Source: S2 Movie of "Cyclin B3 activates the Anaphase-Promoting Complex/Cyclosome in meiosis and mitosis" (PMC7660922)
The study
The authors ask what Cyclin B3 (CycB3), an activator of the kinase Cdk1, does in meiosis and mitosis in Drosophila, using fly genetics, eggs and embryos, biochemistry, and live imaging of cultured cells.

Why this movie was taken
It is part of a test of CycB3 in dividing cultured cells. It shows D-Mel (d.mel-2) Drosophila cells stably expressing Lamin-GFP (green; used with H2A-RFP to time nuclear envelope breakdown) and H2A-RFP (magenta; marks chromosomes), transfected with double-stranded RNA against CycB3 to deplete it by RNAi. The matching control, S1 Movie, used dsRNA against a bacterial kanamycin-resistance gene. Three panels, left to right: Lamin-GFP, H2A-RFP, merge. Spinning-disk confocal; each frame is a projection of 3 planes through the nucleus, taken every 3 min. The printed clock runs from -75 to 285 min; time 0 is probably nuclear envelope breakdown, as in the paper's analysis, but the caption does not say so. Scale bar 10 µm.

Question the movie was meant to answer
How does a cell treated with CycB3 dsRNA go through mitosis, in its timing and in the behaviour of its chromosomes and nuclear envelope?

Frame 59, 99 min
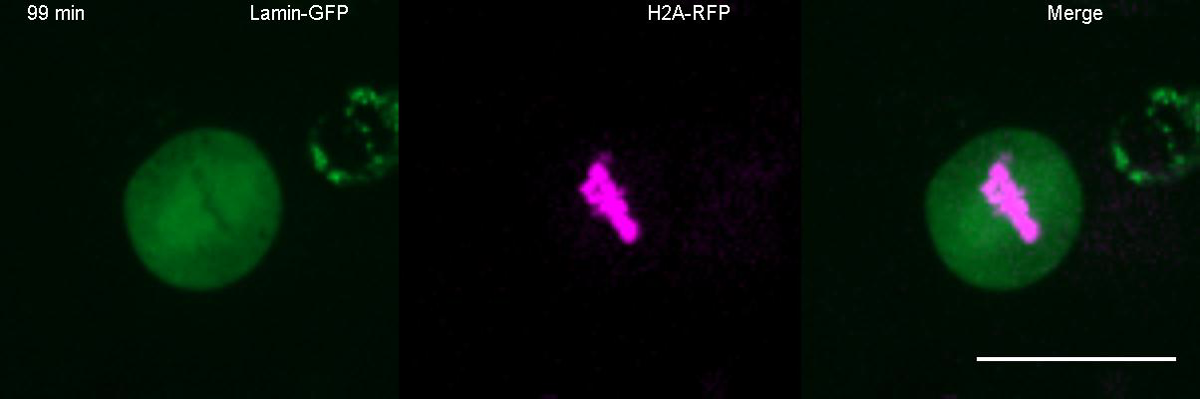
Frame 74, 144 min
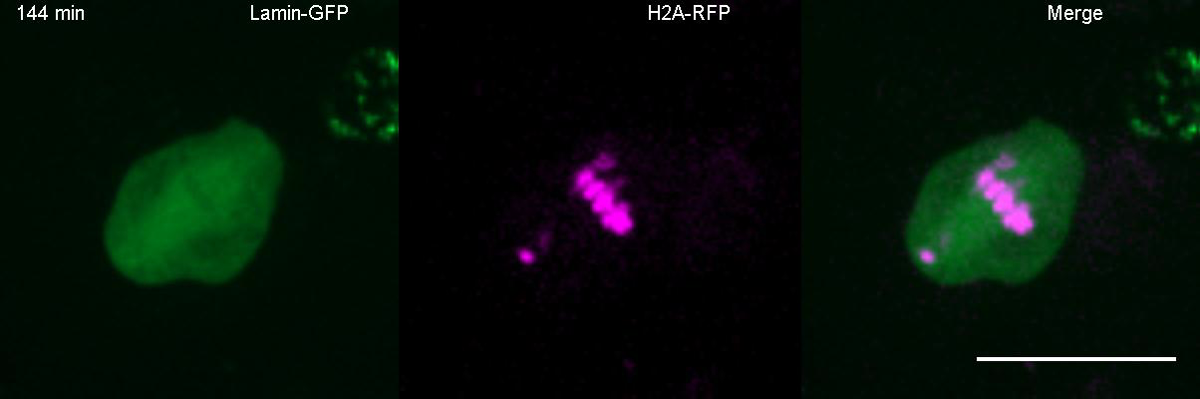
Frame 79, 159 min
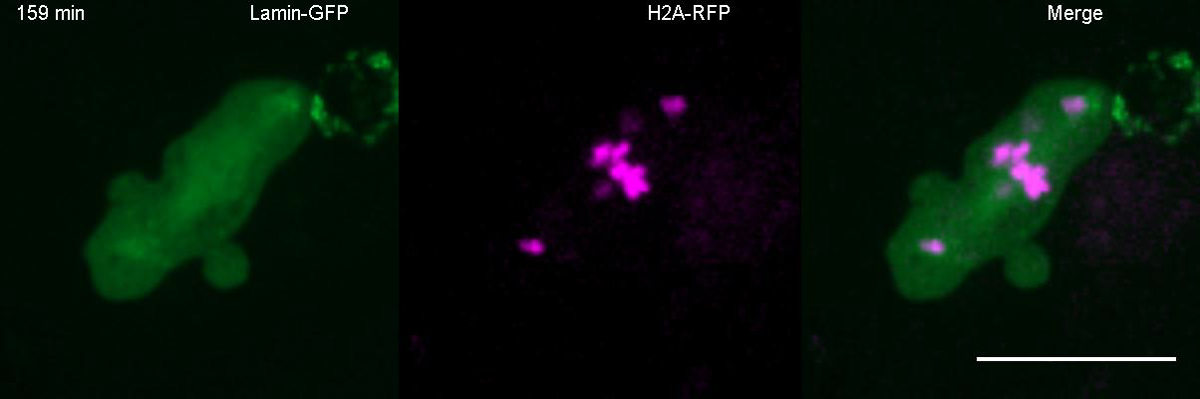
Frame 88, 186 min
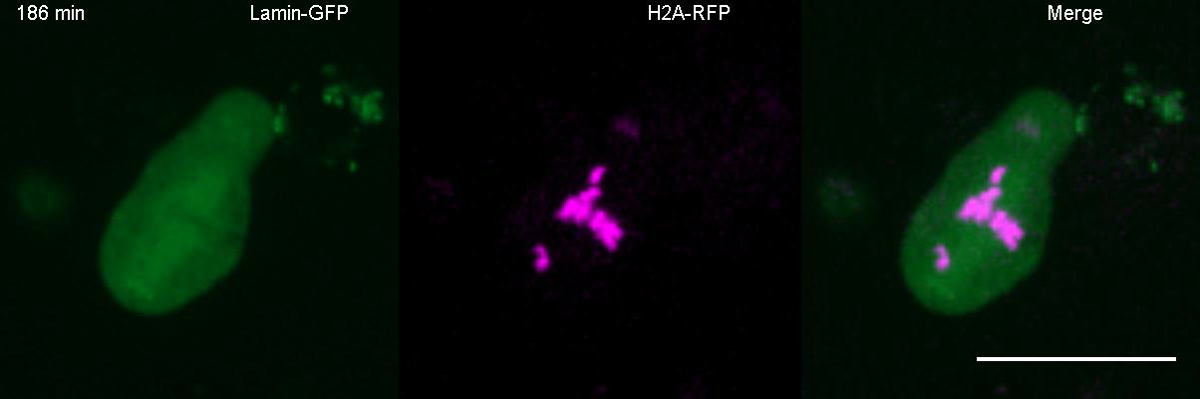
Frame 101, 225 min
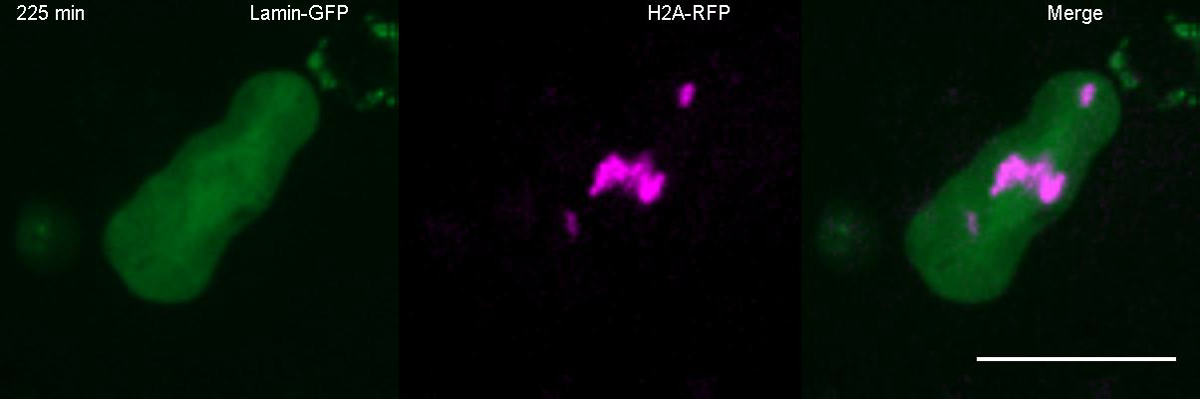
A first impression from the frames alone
Anaphase-like episode starts, gathers lamin locally, then is undone. Seen: between about 144 and 165 min the cell stretches from about 10 to 16 µm and blebs. Lamin-GFP collects beside one outlying chromosome body from about 162 min and rings the other by 171 min. By 186 min most of this lamin has dispersed, the blebs are gone and the cell is shortening, while the central chromosomes stay condensed. Known: lamin recruitment and cortical relaxation normally follow a fall in Cdk1 activity, and blocking cyclin destruction around anaphase onset can return cells to a metaphase-like state (PMC6706241). Inference: this cell may have crossed part of the exit threshold and come back with no added inhibitor, which a weak APC/C push could produce. Stress blebbing plus pole-associated membrane is the main alternative.

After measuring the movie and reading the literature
Arrested cell stretches, gathers lamin, then retreats
One fly cell treated to deplete Cyclin B3 and stuck in mitosis stretched, blebbed and began to collect nuclear-envelope protein on stray chromosomes, then undid most of this and finally divided about an hour later without separating most of its chromosomes; it is a single case, and its cause was not measured.

Limits first. This is one reversed episode in one cell. Cdk1 activity and cyclin B were not imaged in it, full stacks do not exist, and no equally long-arrested cell with CycB3 is available. The only other long-arrested CycB3-depleted cell, in S5, does not repeat it.

What is seen is clear. After more than two hours as a round cell of 8.2-8.7 µm with a compact plate, a chromosome body slipped to the lower pole at about 135-141 min and the cell began to stretch. It reached 15.2 µm with blebs at 165 min, then shortened to 11.3 µm by 207 min with a smooth outline, undoing about 60%. Lamin on the lower body rose from 1.05 to 1.49 times the nearby cytoplasm and fell to 1.04. Compared only at equal, in-focus histone brightness, it was 1.31-1.39 before and 1.04-1.10 after, so lamin did leave. The height of its peak is not focus-matched, and the upper body's loss of its ring is confounded with fading from focus. The plate stayed condensed. At 216-240 min the cell stretched again and cut itself in two.

The control goes through stretch and lamin return once, after anaphase, with no retreat. S5 at first looked like support, because lamin spots filled its cytoplasm and vanished twice. But spot contrast runs opposite to centrosome brightness (rho -0.88), as a moving focal plane would give, so I withdraw it.

Two readings remain. The better supported, about 45%, is local: a long arrest loosens a few chromatids, as known in human cells, and at the poles they relax the cortex and gather lamin until they return. Lamin follows distance from the plate (rho 0.75 over 39 non-independent body-frames), and the first body leaves with or just before the stretch. The first reader's reading, a whole-cell approach to the exit threshold and back, is about 35%; the joint rise and fall fits it, but nothing measured here shows Cdk1 falling, and S5's cyclin B is flat. The two can combine. A weak APC/C push and a role for CycB3 are untested.

The paper shows this cell in Fig 2A but skips from 84 to 234 min and discusses the final cut. Reversal to a metaphase-like state is known in fly S2 cells given a proteasome inhibitor at anaphase onset. What remains new is one example without added inhibitor, before most chromosomes had separated, with shape and lamin seen to reverse.

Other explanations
1. Global hovering at the exit threshold (first reader's reading), about 35%, and it may combine with the above: Cdk1 opposition falls then recovers. For: stretch, blebbing and lamin come together and go together; a committed exit follows in the same order; the control goes through this order once (length 11 to 18.5 µm and lamin 1.1 to 2.9 by 63 min). Against or missing: no Cdk1 or cyclin reading here; in S5, which has a reporter, mean CycB-GFP is flat (about 60-66); the plate takes up no extra lamin and stays condensed. 'Weak APC/C push' is untested.

2. Stress or light-induced blebbing with polar membrane, about 12%. For: long imaging, a nearby ghost cell. Against: stretch lies on the spindle axis, the matched-focus lower chromosome body gains and loses lamin, the cell later divides and builds nuclei.

3. Focus or imaging artefact for the lamin part, about 8%. Partly true of the upper body and of the peak height; it does not explain shape, or the matched-focus fall on the lower body.

4. Loss of cohesion versus partial separase cleavage as source of the stray bodies: cannot tell.

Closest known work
Nearest, opened in passages: PMC6706241. Drosophila S2 and human cells given MG132 just before or at anaphase onset stay anaphase-like and often revert to a metaphase-like state ('mitotic reversal'; it cites Potapova 2006, which I did not open). It also states a position-dependent model of exit for Drosophila. Same: reversible exit-like state in related fly cells, spatial control. Differs: drug added, sister chromatids already separated, reversal described by chromosomes and cyclin B. Left as new: one cell with no added inhibitor, most chromosomes unseparated, with shape and lamin seen to reverse.

PMC3149067 (opened in passages): prolonged metaphase arrest in human cells gives uncoordinated cohesion loss and scattering 44-360 min after envelope breakdown; fits the stray bodies, no exit reversal described in passages read.

PMC7660922 (source, opened): same cell, final outcome.

Abstracts only: PMC8490981 (Aurora B and polar cortex clearing), PMC10040841 (position-dependent Aurora control), PMC2991249 (C. elegans CYB-3). Polar relaxation by chromosome-borne PP1-Sds22 in flies is recalled, not found by my search.

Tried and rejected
S5 lamin oscillation as a second example: withdrawn. Spot count falls 15 to 4 (184-188 min) and 23 to 3 (204-208 min), but over 20 frames spot contrast runs opposite to centrosome brightness (rho -0.88 and -0.80), and over 58-68 follows the neighbour's imaged area (0.89); this is what a shifting focal plane gives. In the first collapse centrosomes hardly change, so that one is open, not shown. My earlier reading that the neighbour argued against refocusing did not survive this test.

Distance as no factor: rejected, rho 0.75. Defocus as the whole cause: rejected for the lower body at matched H2A brightness, not for the upper. Spliced or duplicate frames: none. Lengths from the S5 masks in checks: unreliable, not used. Lamin bodies in S3 and S4 before anaphase look like remnants of envelope breakdown.

